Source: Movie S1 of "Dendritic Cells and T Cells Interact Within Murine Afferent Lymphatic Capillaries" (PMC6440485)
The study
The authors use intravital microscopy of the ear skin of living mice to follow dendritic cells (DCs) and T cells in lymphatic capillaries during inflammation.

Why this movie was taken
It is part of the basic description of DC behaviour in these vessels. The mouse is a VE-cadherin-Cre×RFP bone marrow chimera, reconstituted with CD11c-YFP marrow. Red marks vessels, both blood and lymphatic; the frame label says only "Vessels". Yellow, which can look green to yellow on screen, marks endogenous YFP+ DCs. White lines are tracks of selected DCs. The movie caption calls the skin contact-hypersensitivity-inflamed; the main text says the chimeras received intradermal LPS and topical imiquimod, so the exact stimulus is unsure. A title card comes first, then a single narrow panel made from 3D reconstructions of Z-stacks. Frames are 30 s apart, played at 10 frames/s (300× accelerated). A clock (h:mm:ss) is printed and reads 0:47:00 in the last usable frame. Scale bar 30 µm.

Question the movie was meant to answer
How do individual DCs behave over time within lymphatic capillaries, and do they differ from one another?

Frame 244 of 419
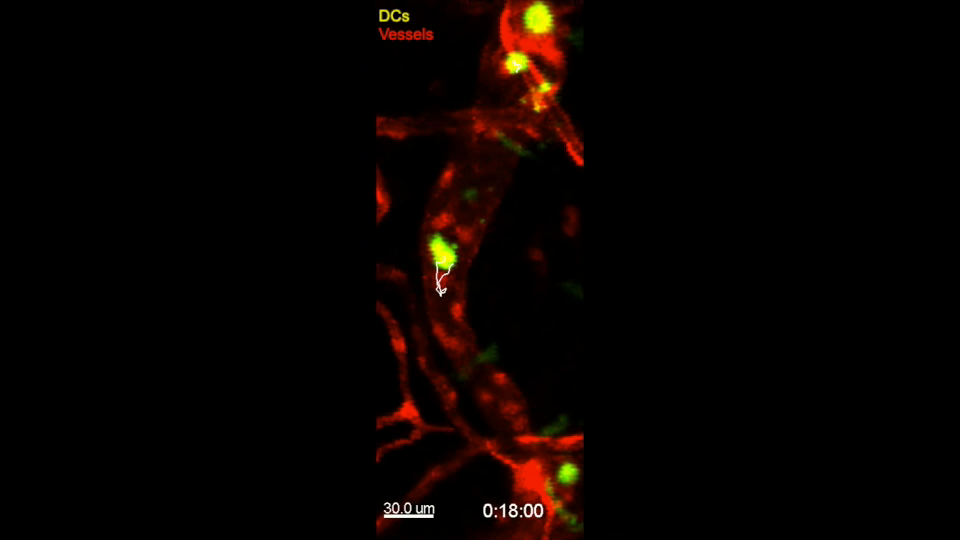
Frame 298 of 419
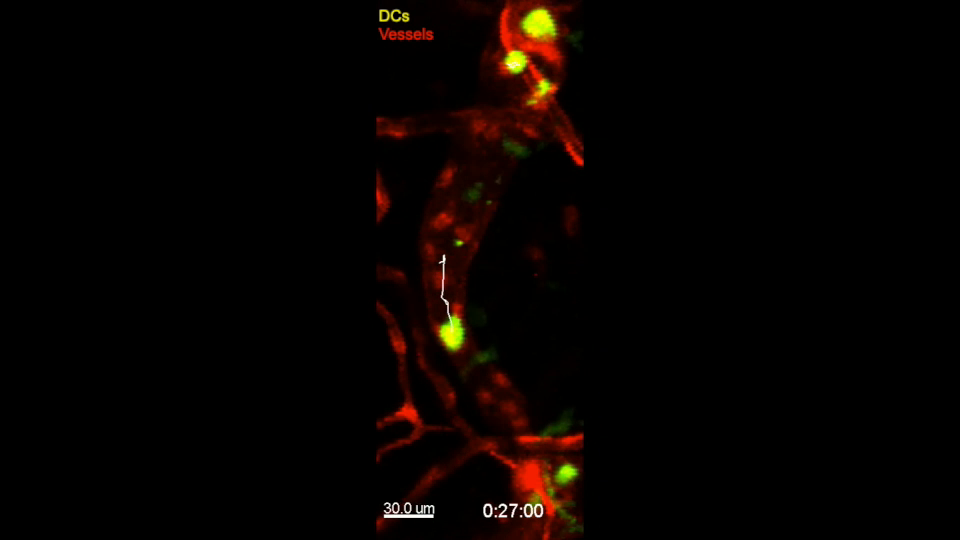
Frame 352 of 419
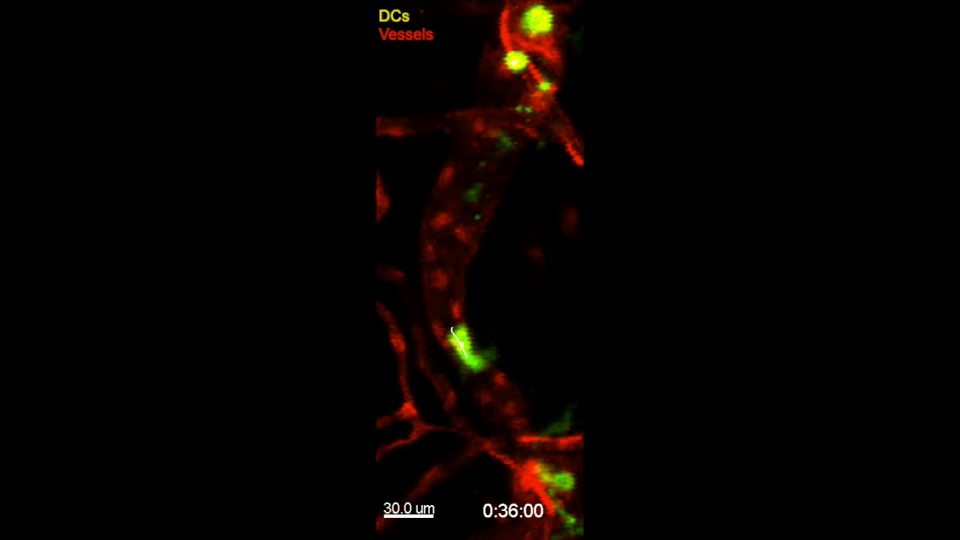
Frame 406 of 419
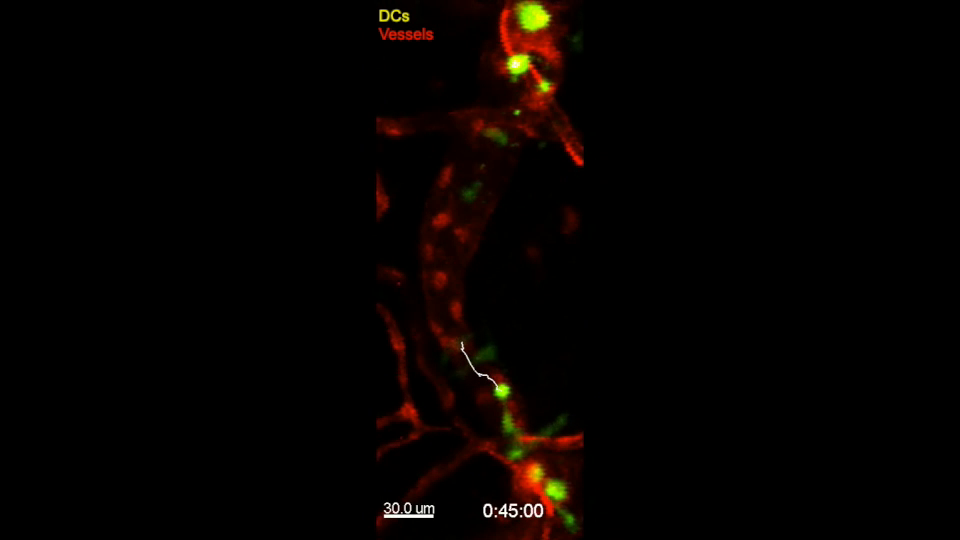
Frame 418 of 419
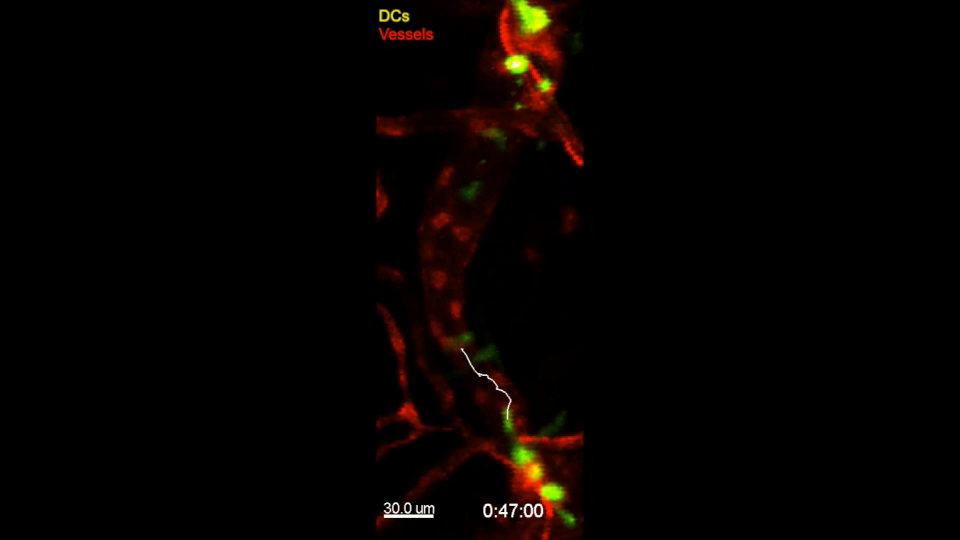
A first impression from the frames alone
The DC's brief retreat and the shed fragment's backward movement begin together, hinting at a pulse of reverse lymph flow. Seen in frames: the fragment rests in place from about 0:20:30 to 0:30:30, then moves backward along the vessel. The patrolling DC, tens of micrometres away, stretches and retreats about 8 µm between 0:31:00 and 0:32:30. RFP-marked endothelial spots do not make a matching shift, so panel drift does not explain it. Inference: two unconnected objects starting backward together could report a short retrograde displacement of lymph, with the DC held at the wall and so displaced less than the loose fragment. The fragment would then be an accidental flow tracer. Against this, the DC regains its ground by 0:34:00 while the fragment continues backward, so flow could explain only the start. Chance, or carriage of the fragment by an unlabelled cell, remains possible.

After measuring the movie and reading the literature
One overlap of backward movements, no shared push shown
In one mouse ear lymphatic, a crawling immune cell and a bit it left behind both slipped backward around the same minute once, but over the whole record their steps do not match and either often moved without the other, so a pulse of reverse lymph flow pushing both is not supported.

What the claim needs most, an independent flow tracer, particle depth and faster imaging, is not in this movie, and there is only one event: one dendritic cell (DC), one fragment, one overlap. The cause is untested.

Both retreats are seen. The panel does not drift. The DC falls back 8.2 µm from 30.5 to 32.5 min and recovers by 34 min; the fragment falls back 17.6 µm from 30 to 34 min.

Whether they start together is unresolved. The fragment loses 6.5 µm in the minute before the DC's first clear backward step, which suggests a lead. Breakpoint fits, however, put the changes at 29.8 and 30.2 min, with an uncertainty on the difference of -0.5 to 1.4 min. So the proposed refutation by differing onsets is not met.

A shared push should also show in the steps. Over 27 shared steps the correlation is 0.07, against about 0.8 in two positive controls; in 7 of 10 backward fragment steps the DC went forward. From 32.5 to 34 min they moved oppositely. Earlier, the fragment went back 8 µm while the DC advanced 15 µm, and was therefore not resting as first described. Against my reading, three of four short windows around the event give positive correlations (0.35 to 0.62, p 0.056 to 0.15), though these windows were chosen afterward and the 30-34 min window gives 0.14. Dim upstream particles cannot decide: different matchings give forward, no, or 6.7 µm backward movement.

The ordinary reading suffices for most of this. The DC retreats four times in the movie, and patrolling with reversals fits the paper and a related review. The fragment's steps are close to thermal motion for a particle of a few µm (an estimate that assumes it floats in the lumen), although its full run is longer than diffusion readily gives. Slow drift or carriage by an unseen cell stays open. Published mean lymph speeds of 3-5 µm/s would carry a free particle about 100 µm between images, so appreciable flow is unlikely here, unless the fragment was attached. The bright fragment also vanishes between 34.0 and 34.5 min; what seems to continue is probably a dimmer neighbour.

The source paper's Figure 1, searched text and supplement contain no fragment or in vivo flow measurement. Of three other movies opened, none offered a test.

Verdict: the two retreats and their overlap are present; simultaneity is unresolved; a pulse of reverse lymph is not supported and is put at about 8%.

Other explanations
1. Shared pulse or slow shift of lymph moving both, about 8%. For: both net displacements are backward at 30.5-32.5 min (DC -8.2, fragment -7.5 µm), onset difference unresolved, positive local correlation; matching the dim-particle pattern directly between 30.5 and 32.5 min gives -6.7 µm. Against: no coupling over the full record; opposite motion at 32.5-34 min; step-by-step matching of the same dim pattern gives mostly forward shifts (+6.1, +1.8, +3.7, -1.8 µm) and a nearest-neighbour track gives -0.4 µm. The dim particles therefore contradict themselves and count for neither side. A review gives mean capillary lymph velocity of 3-5 µm/s, about 100 µm per image interval; these steps are 2-4 µm, so any flow would be far slower.

2. Slow sustained retrograde drift of loose particles only, about 10%. For: kymograph streaks moving against the DC's net direction after 30 min. Against: tracks are dim and confusable with static spots; t = -2.1 and -1.1; earlier dim particles moved both ways.

3. Carriage or uptake of the fragment by an unlabelled cell, about 7% as the main cause. For: quiet, then moving, then gone in one interval. Against: no carrier visible; loss from the imaged depth would look the same.

4. Drift or duplicated frames, under 1%: checks.

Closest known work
Nearest: PMC6440485, the source (opened by passages; Figure 1): same movie, DC patrolling and arrest reported; no fragment tracking or in vivo flow claim.

PMC8161367 (opened by passages): review; leukocytes crawl and patrol in capillaries, about 20% of DC net movement (about 1.2 µm/min) is downstream, lymph averages 3-5 µm/s. Same: DC reversals are expected. Differs: no shed fragments as tracers in the passages read.

PMC9039365 (opened by passages): dermal capillary flow model without backflow; cites velocities of 10^-7 to 10^-3 m/s and rat dermal lymphatics with varying flow and backflow. Slow or reversing lymph is thus not itself new.

PMC6426755, PMC11837973: search listings only, not opened.

Left as new: nothing established; a single unexplained overlap in time.

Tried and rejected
Panel drift. Coupling of DC rear, front or centroid to the fragment at lags -4 to +4 steps. My own first argument that the fragment leads by a minute: dropped as proof, because breakpoint fits do not separate the onsets. My own argument that an upstream particle stayed put from 30.5 to 32.5 min: dropped, because other assignments give up to -6.7 µm. Continuation of the bright fragment after 34 min: not accepted, it vanishes in one step. Late dim-particle tracks: they probably end on static spots near 67-71 and 28 µm, so their drift is not relied on.

